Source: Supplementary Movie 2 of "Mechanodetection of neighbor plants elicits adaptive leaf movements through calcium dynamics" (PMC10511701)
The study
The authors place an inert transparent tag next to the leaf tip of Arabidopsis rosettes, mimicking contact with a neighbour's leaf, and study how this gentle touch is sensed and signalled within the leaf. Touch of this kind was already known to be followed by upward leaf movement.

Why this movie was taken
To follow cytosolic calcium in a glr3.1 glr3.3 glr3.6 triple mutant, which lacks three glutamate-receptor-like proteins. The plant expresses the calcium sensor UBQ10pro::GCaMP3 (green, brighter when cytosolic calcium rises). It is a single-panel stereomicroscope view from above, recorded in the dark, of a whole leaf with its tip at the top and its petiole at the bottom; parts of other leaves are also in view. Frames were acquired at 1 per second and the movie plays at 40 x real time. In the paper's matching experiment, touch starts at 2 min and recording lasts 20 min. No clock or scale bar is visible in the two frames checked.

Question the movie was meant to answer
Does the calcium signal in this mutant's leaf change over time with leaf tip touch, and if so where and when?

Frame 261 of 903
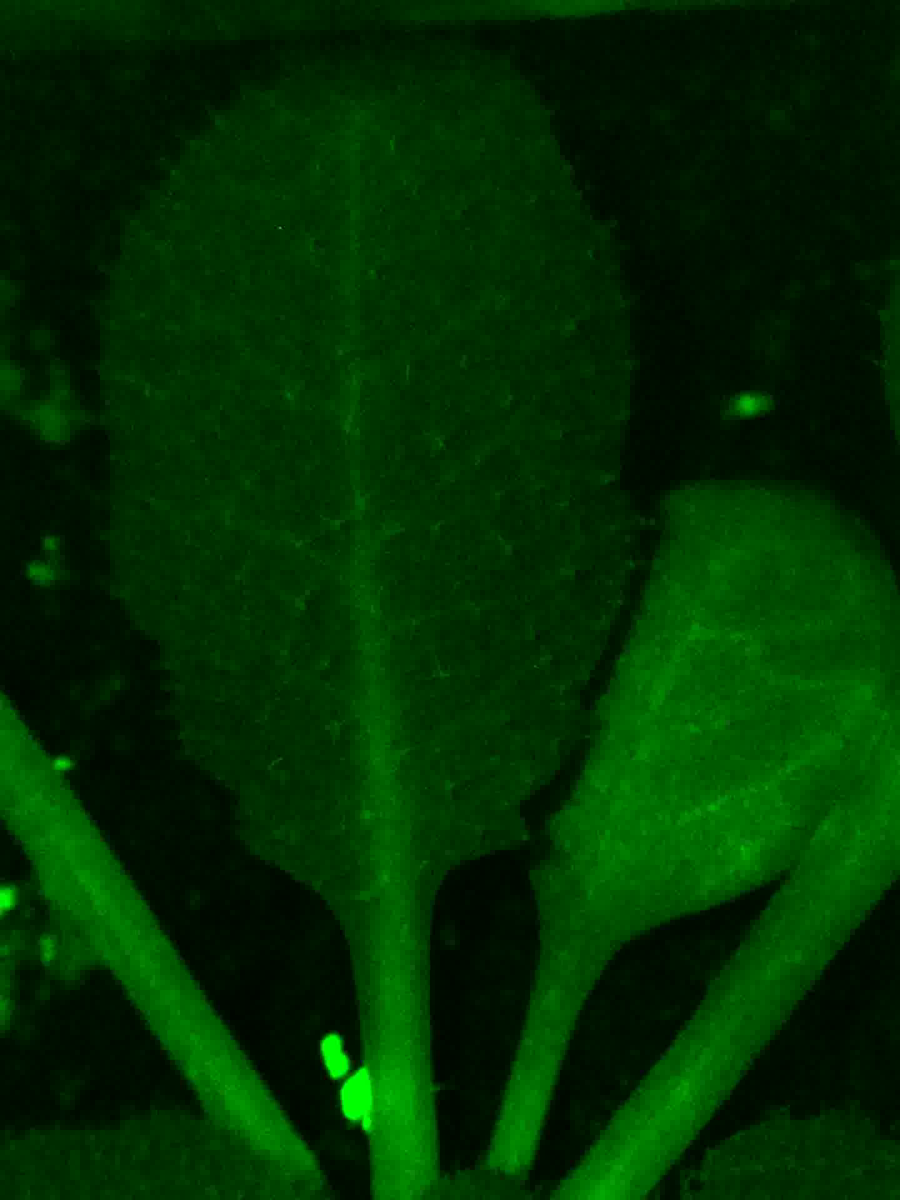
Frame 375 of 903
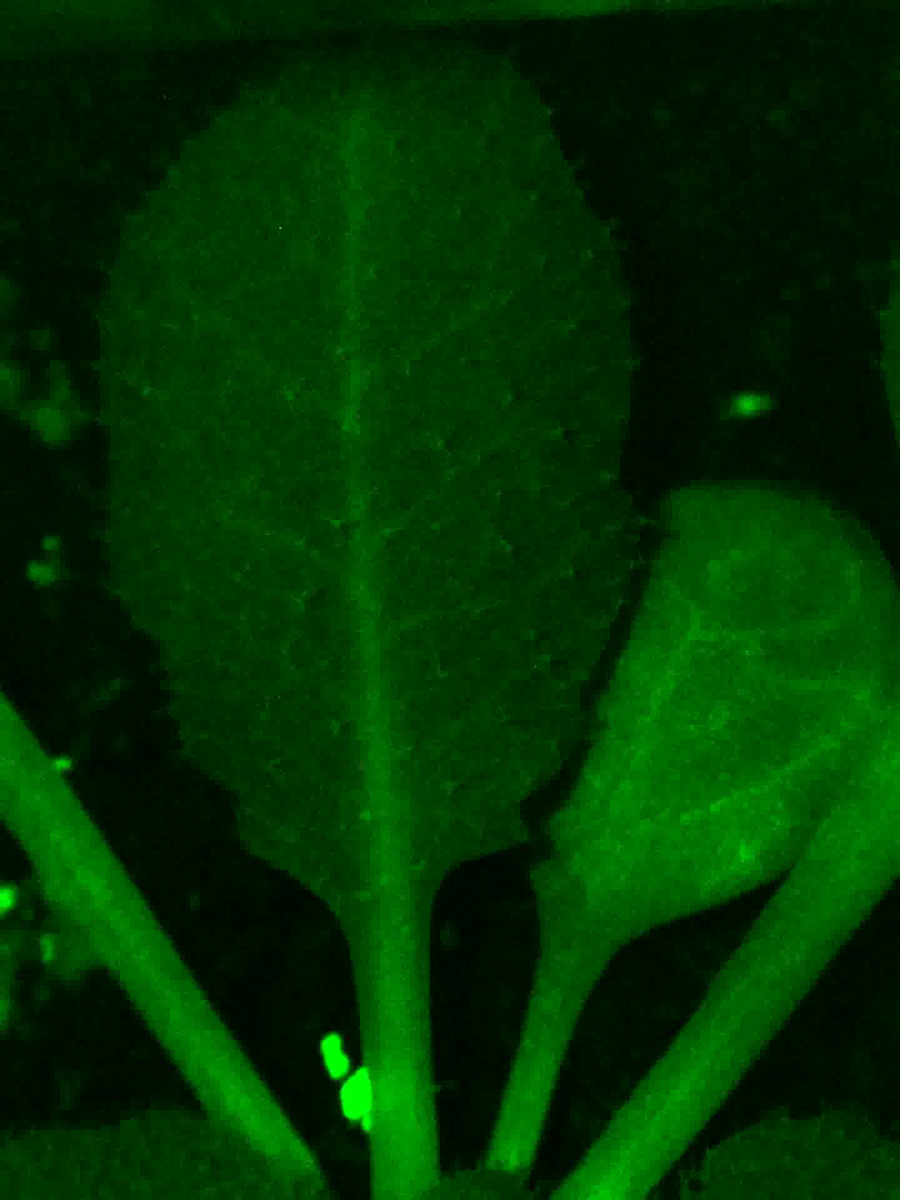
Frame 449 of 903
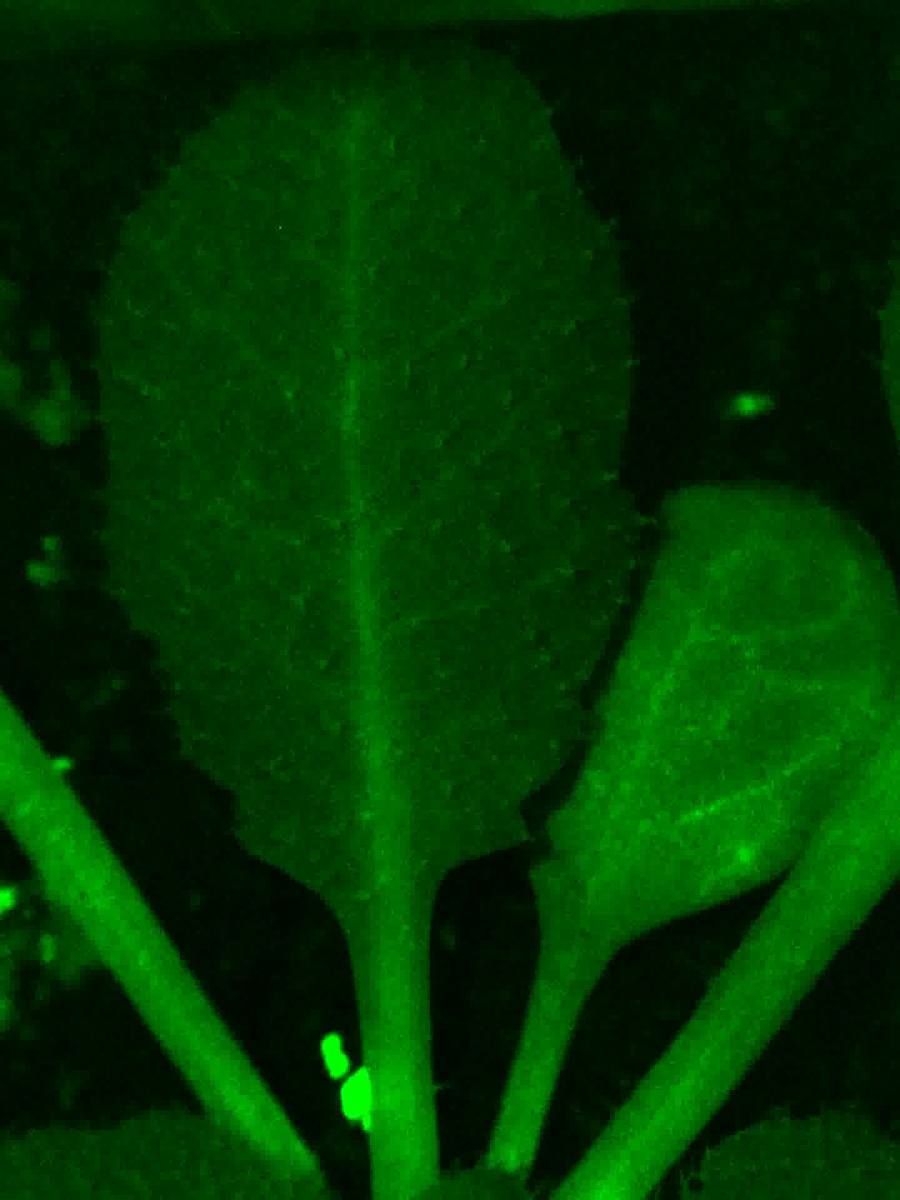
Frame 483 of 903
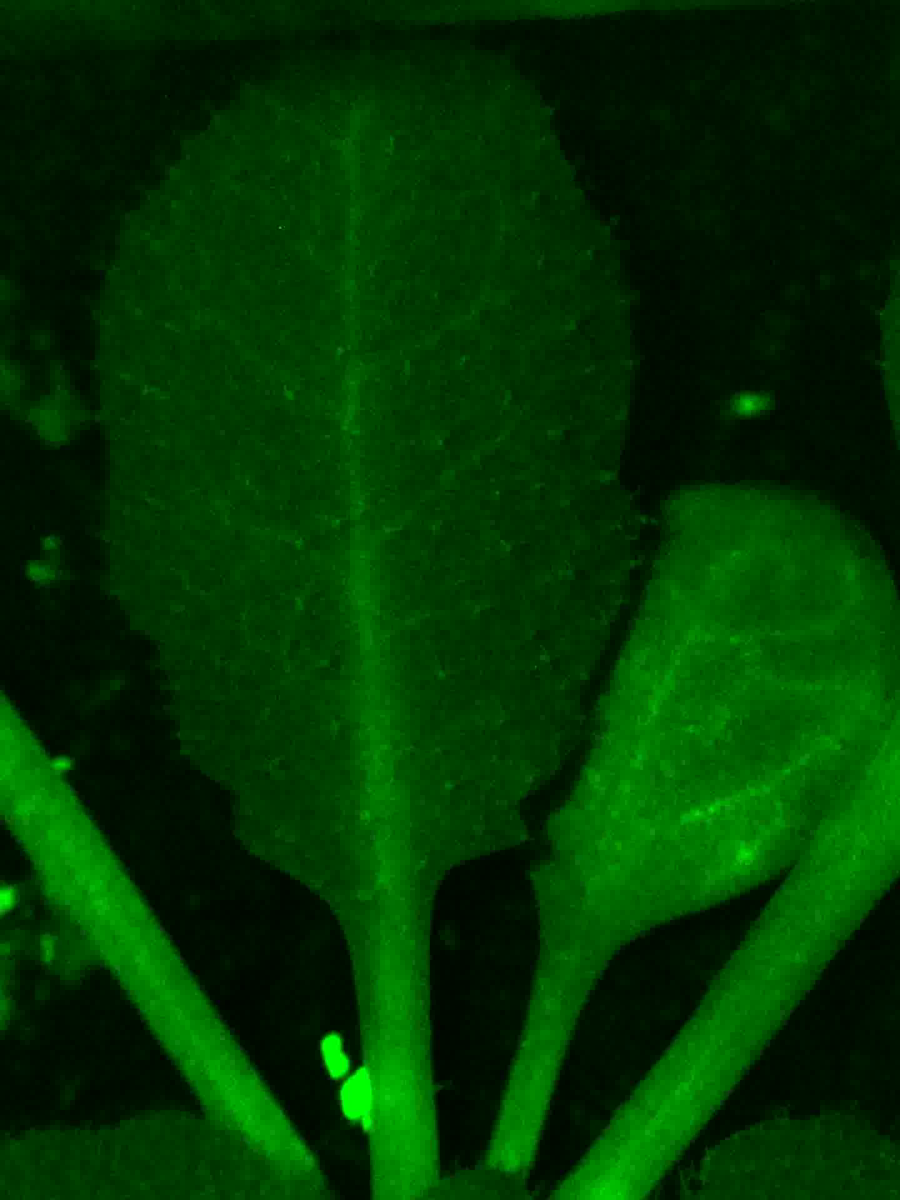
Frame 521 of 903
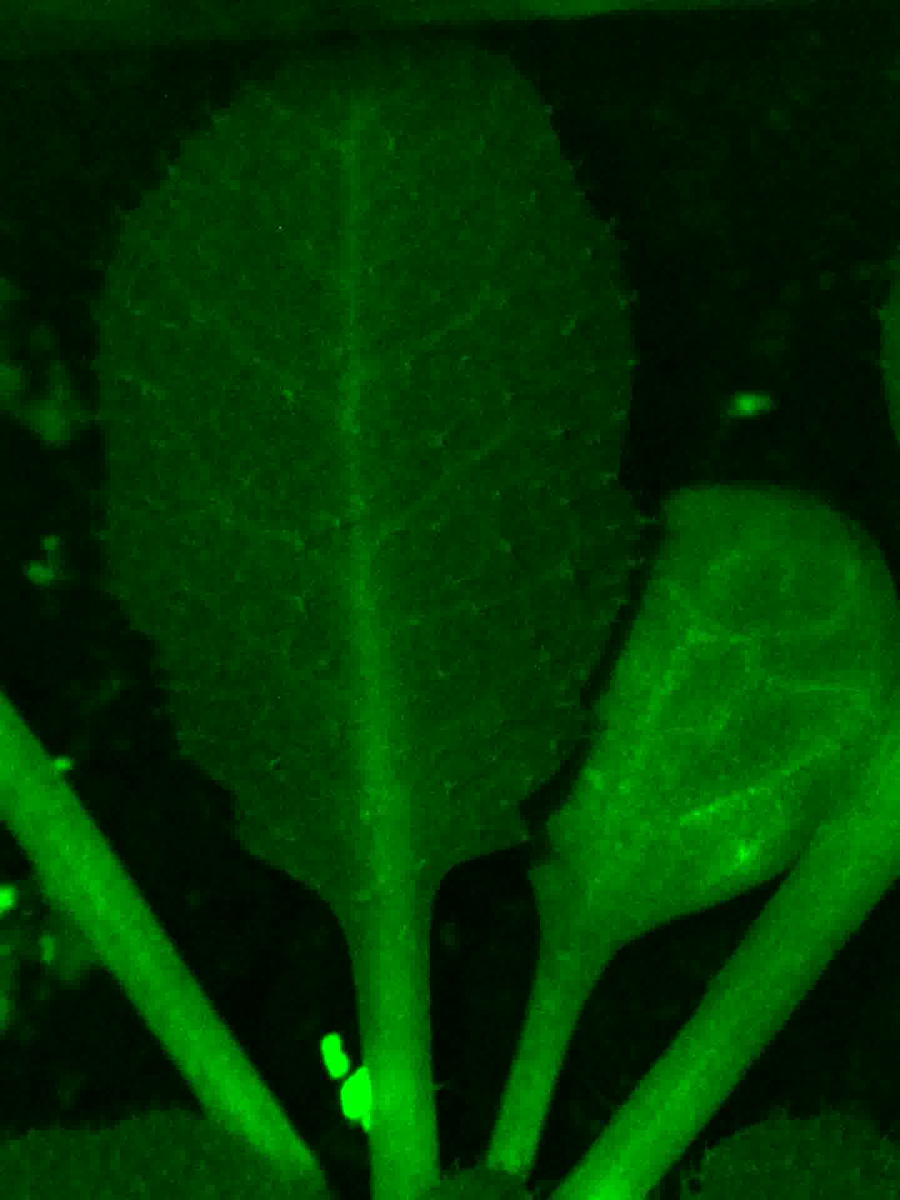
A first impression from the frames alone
The slow, non-recovering brightening with emerging veins may be partly optical, from chloroplast movement, rather than purely a calcium rise. Seen: touched and untouched tissues brighten over minutes and stay bright, and stationary vein networks become clear in both the touched leaf and the neighbour, while the tag and debris do not rise in step. Known: strong blue light makes mesophyll chloroplasts move to the side walls through phototropins within minutes to tens of minutes, so leaves become more transparent. Inference: less chlorophyll screening would let more excitation in and more GCaMP3 light out. That would give a sustained, plant-wide rise and expose deeper veins with no change in calcium. The notes considered phototropin-driven calcium entry but not this optical route. Petioles have fewer chloroplasts, so their rise is harder to explain this way.

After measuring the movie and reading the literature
Touch-independent leaf brightening; optical cause unproven
In this mutant plant all 13 green regions measured, touched or not, slowly brighten and stay bright, much as the paper's untouched controls do, but whether shifting chloroplasts add to it was not tested and cannot be told from this movie.

The first reader saw the whole plant brighten slowly, with veins emerging, and suggested that chloroplasts moving aside under blue excitation might be part of the cause. The test that would decide it, calcium-insensitive GFP or a chloroplast-movement mutant, does not exist in these movies. The cause is therefore untested.

The brightening itself is real in this one plant. All 13 green regions rise between frames 201 and 889, 8 of 8 of them outside the touched leaf, while debris, tag and soil stay within about 1%. It recurs in 8 of 8 regions in wild type, although the touched tip there falls back from its peak, and in 7 of 8 in gl1, where one neighbouring blade falls. The paper plots the same course: untouched controls climb about 0.3-0.5 and stay up (Fig. 3c). Subtracting controls leaves the mutant near zero at positions 3-6 and gl1 near zero at positions 2-6. The mutant tip remains 0.2-0.4 above control, so a local touch response is not excluded.

Does optics fit? Partly. Trichomes stand above the chlorophyll, and 86 of 97 gain less than the blade beside them, while midrib excess grows at 53 of 68 points. The same tracker does find brightening spots when trichomes are touched (31 of 145). Less screening of deep tissue would produce this, but so would calcium rising in mesophyll and veins and not in hairs. Blue light does make leaves more transparent.

Optics alone fits poorly. Petioles rise 30-48%, near the blades, though green stems can also show the optical effect. A hot spot in the neighbour reaches 2.19-fold against 1.34 for that leaf, and tissues reach half-rise anywhere from frame 321 to 609. Mean midrib brightness, however, flattens along with the blade, which does not separate the ideas. GCaMP3 controls in another laboratory were relatively stable under similar light.

Before touch, five of five blade regions brighten about 20-30% and mostly reverse, while several petioles and the neighbour dim. This looks more like sensor physiology than chloroplast travel; that is inference. It falls in the two-minute F0 window.

My judgement: a touch-independent response to imaging conditions, probably excitation light, about 75%; some chloroplast optics in blades about 30%; optics as the main cause about 7%. The nearest known result is the paper's own control curve. What is left as new is an untested caution, and interest is low to moderate.

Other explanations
1. Light-triggered cytosolic calcium, phototropin-linked: about 40% as main cause. For: blue light raises cytosolic calcium, peak influx in minute 3 (reviewed in PMC4915525); the fast, reversible pre-touch blade transient shows faster changes than chloroplast travel normally gives (inference). Against: published responses are transient, this is sustained.
2. Cytosolic pH, redox or sensor photophysics: about 20%; untested, and the search found no direct case.
3. Touch-induced calcium as cause of the plant-wide rise: about 10%. Against: untouched controls. For: tip component in the mutant, and all plants in the movies were touched.
4. Lamp, exposure or display scaling: under 3%; flat debris, tag, soil.
5. Focus or movement: small, about 1 px; could affect trichome sharpness and edges.
6. Chloroplast optics alone: about 7%.

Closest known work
Nearest: PMC10511701 (source, opened): already plots the touch-independent rise in controls. Left as new: only the untested suggestion that chloroplast optics contributes.
PMC13714551 (opened in part): blue-light avoidance raises Arabidopsis reflectance and transmittance, absent in phot1phot2; also detectable in green stems, so petioles are not immune. No green reporter.
PMC5014152 (opened in part): chloroplast movement by transmittance after blue pulses; no biosensor.
PMC4915525 (opened in part): transient phototropin calcium; notes cameleon excitation overlaps phototropin action spectra: the calcium route, not the optical one.
PMC3163223 (opened in part): GFP leaves brighter at petioles, midribs and veins because of less competing chlorophyll; static.
PMC5614317 (opened in part): GCaMP3 leaves under 450-490 nm, untreated controls relatively stable over 30 min (controls above 0.2 dF/F discarded); counts against an inevitable optical rise.
Searches found no paper on chloroplast movement confounding a leaf biosensor; open abstracts only.

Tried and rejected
Fixed-pixel trichome comparison gave a false late fall; replaced by local-maximum tracking. My earlier statement that veins keep rising after the blade plateaus holds for local vein excess only: mean midrib brightness changes just 1.04 after frame 451. Movie 1 right-petiole box missed tissue; re-measured at 3 points. Movie 4 levels before and after the tag were not compared because of an 8 px shift, except vein contrast after registration (0.038 at start, 0.026 by frame 81, 0.114 by frame 601). Fine texture before about frame 150 in the main movie rejected because it steps as the tag enters.

